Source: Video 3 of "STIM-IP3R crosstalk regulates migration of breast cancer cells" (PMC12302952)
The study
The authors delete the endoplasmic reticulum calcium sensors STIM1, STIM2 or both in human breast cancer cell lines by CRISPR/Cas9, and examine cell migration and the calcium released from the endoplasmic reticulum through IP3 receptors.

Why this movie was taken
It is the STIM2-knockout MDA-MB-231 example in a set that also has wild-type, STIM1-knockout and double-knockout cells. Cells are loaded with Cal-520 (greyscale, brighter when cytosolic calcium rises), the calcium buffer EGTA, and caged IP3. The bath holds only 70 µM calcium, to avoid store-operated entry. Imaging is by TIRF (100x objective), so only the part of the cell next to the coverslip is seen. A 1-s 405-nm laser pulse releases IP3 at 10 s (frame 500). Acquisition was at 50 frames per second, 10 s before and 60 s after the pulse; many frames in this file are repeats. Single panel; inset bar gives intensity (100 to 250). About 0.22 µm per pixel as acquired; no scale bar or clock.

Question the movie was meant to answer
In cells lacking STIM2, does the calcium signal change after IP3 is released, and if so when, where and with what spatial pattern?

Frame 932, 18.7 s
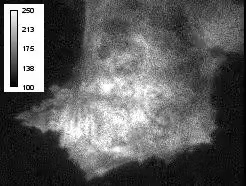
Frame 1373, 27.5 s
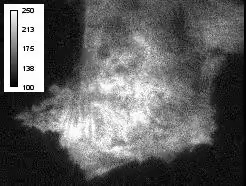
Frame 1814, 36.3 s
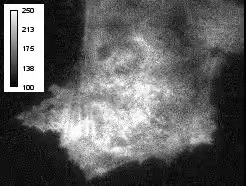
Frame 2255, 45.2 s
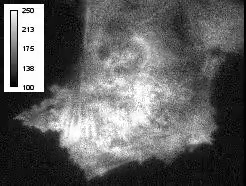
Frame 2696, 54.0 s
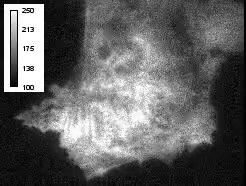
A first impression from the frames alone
Sustained cell-wide rise that lasts a minute despite EGTA and low bath calcium, and outlives the busiest puffing. Seen: Cal-520 climbs from about 13 s to close to 30% above rest (including the step at the pulse) by about 30 s, and holds to 70 s without clear decline while trains and long openings give way to sparse single puffs. The neighbour keeps a small step and adds little. Known: diffuse IP3-receptor release can sustain a global signal after puffs stop in HEK cells. Inference: continued diffuse release balanced by pumps, slow clearance, saturation of the loaded EGTA, or STIM1-driven entry could each hold the plateau. A persistent plateau is a candidate phenotype of changed store handling without STIM2, but this is one cell.

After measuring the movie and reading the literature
Cell-wide calcium stays raised after puffs fade
In one breast cancer cell lacking STIM2, calcium rises across the whole visible footprint for about 20 seconds after an IP3 flash and then stays raised to the end of the minute while brief local bursts weaken, which is the behaviour the source paper itself plots.

No movie here can tell calcium release from slow removal: none blocks IP3 receptors, pumps or entry channels, and none omits caged IP3 in TIRF. What follows is a sound observation with a borrowed cause.

In the one STIM2-knockout cell shown, fluorescence jumps at the pulse, climbs for about 20 seconds and stays up. Background-subtracted, it is 1.15 times rest just after the pulse, 1.34 at 28-35 s and 1.345 at 60-70 s. The slow part is 17.5%, present in 23 of 23 tiles, with 98% of its peak left at the end. The neighbour shows a small step, a little more, and a slow fall. Shift and clipping are too small to cause it.

Three measurements counsel caution. The cell was already puffing and drifting up before the pulse. Its rim rises more than its centre. The instant step also occurs in wild-type and double-knockout cells, and cells without caged IP3 show a small one, so about half of the "30%" may be partly a laser effect.

Local activity does fade: fluctuation drops from 6.47 just after the pulse to about 1, below its pre-pulse 3.03. Planted puffs are recovered at least as well late as early, though faint ones are missed.

A lasting rise appears in 3 of 3 single-knockout cells, 1 of 2 double knockouts and 0 of 1 wild type. Persistence with fading local activity is seen in the same 3 of 3 single knockouts, but the LM2-4 double knockout holds its level while still puffing. Wild-type and MDA double-knockout cells rise by 3.5-5% and fall back, on falling baselines that may hide more. With one cell per genotype, this does not establish a STIM2 phenotype.

Diffuse IP3-receptor release is the best explanation. EGTA-loaded HEK cells behave this way, and the caged analogue is slowly degraded. Store-operated entry is less likely: bath calcium is low and the STIM1 knockout, which lacks such entry, rises more. Entry in this cell was not tested, and slow clearance stays open.

The paper already reports this. Fig. 5D plots the S2KO mean reaching about 1.29 and flattening after about 44 s, Fig. 5E plots falling puff release, and the legend states the contrast. The text gives 180% of wild-type global release and credits diffuse release. Fig. S5G shows single cells, including double-knockout responders. Beside PMC7253181, only this cell's kinetics and its neighbour are left unreported, which is little.

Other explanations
1. Slow clearance or equilibration with loaded EGTA after release has stopped: about 15%. For: flat level, single tau of 7.8 s. Against: in bulk imaging without EGTA the signal falls over tens of seconds in all genotypes, but EGTA and TIRF differ. Untested here.
2. STIM1-driven store-operated entry: about 10%. For: S2KO cells keep most of a reduced SOCE in 2 mM calcium (Fig. 1A,B). Against: bath of 70 uM calcium, chosen to avoid entry; S1KO, with SOCE abolished, rises more, and the LM2-4 dKO also holds a level. These are other cells, so entry in this S2KO cell is not excluded.
3. Laser effect on dye, or closer glass contact: about 5% for the slow rise, likely for part of the step. For: steps of 1.075-1.076 in dKO and WT, small step without ci-IP3, brighter rim. Against: WT and dKO get the same pulse and rise by only 3-5% at most, though bleaching may mask some; shift <=0.05 px.
4. Spontaneous activity that began before the pulse: about 1.5%. For: pre-pulse puffs and drift of +0.28 per min. Against: that drift, extended for 20 s, is about half the slow rise and would not then flatten.
5. Summed detected puffs: about 0.5%. Local activity falls while the level holds; faint puffs below the detection limit are not excluded.

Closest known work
PMC12302952 (source, opened): same cells and movie, both curves plotted. Left as new: only this cell's kinetics and the neighbour.
PMC7253181 (Lock and Parker 2020, opened at passages): same TIRF, Cal-520, i-IP3, with an EGTA test; puffs stop before the global peak and diffuse release sustains it. Differs: HEK cells, STIMs intact, zero-calcium bath, larger and faster signals that decay.
PMC6032054 (abstract only): STIM1-knockout fibroblasts with enhanced PDGF calcium signals, upstream mechanism.
PMC10406432 (abstract only): IP3 receptors regulate SOCE via STIM1, the reverse direction.
The search for STIM-IP3R crosstalk with diffuse release returned the source as the only direct match.

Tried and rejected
Drift, repeated frames, clipping and a field-wide brightness change do not produce the rise. Plateau as a mark unique to STIM2 loss rejected: S1KO and an LM2-4 dKO cell also hold a raised level. 'Puffs stop' rejected: some remain to 70 s. Puff counts were dropped as main evidence because sign-flipped controls gave 33 events; replaced by local fluctuation variance with planted-puff recovery. My earlier wording that WT and dKO show essentially no slow rise is narrowed: they rise by 3.5% and 5% and fall back, on a falling baseline.

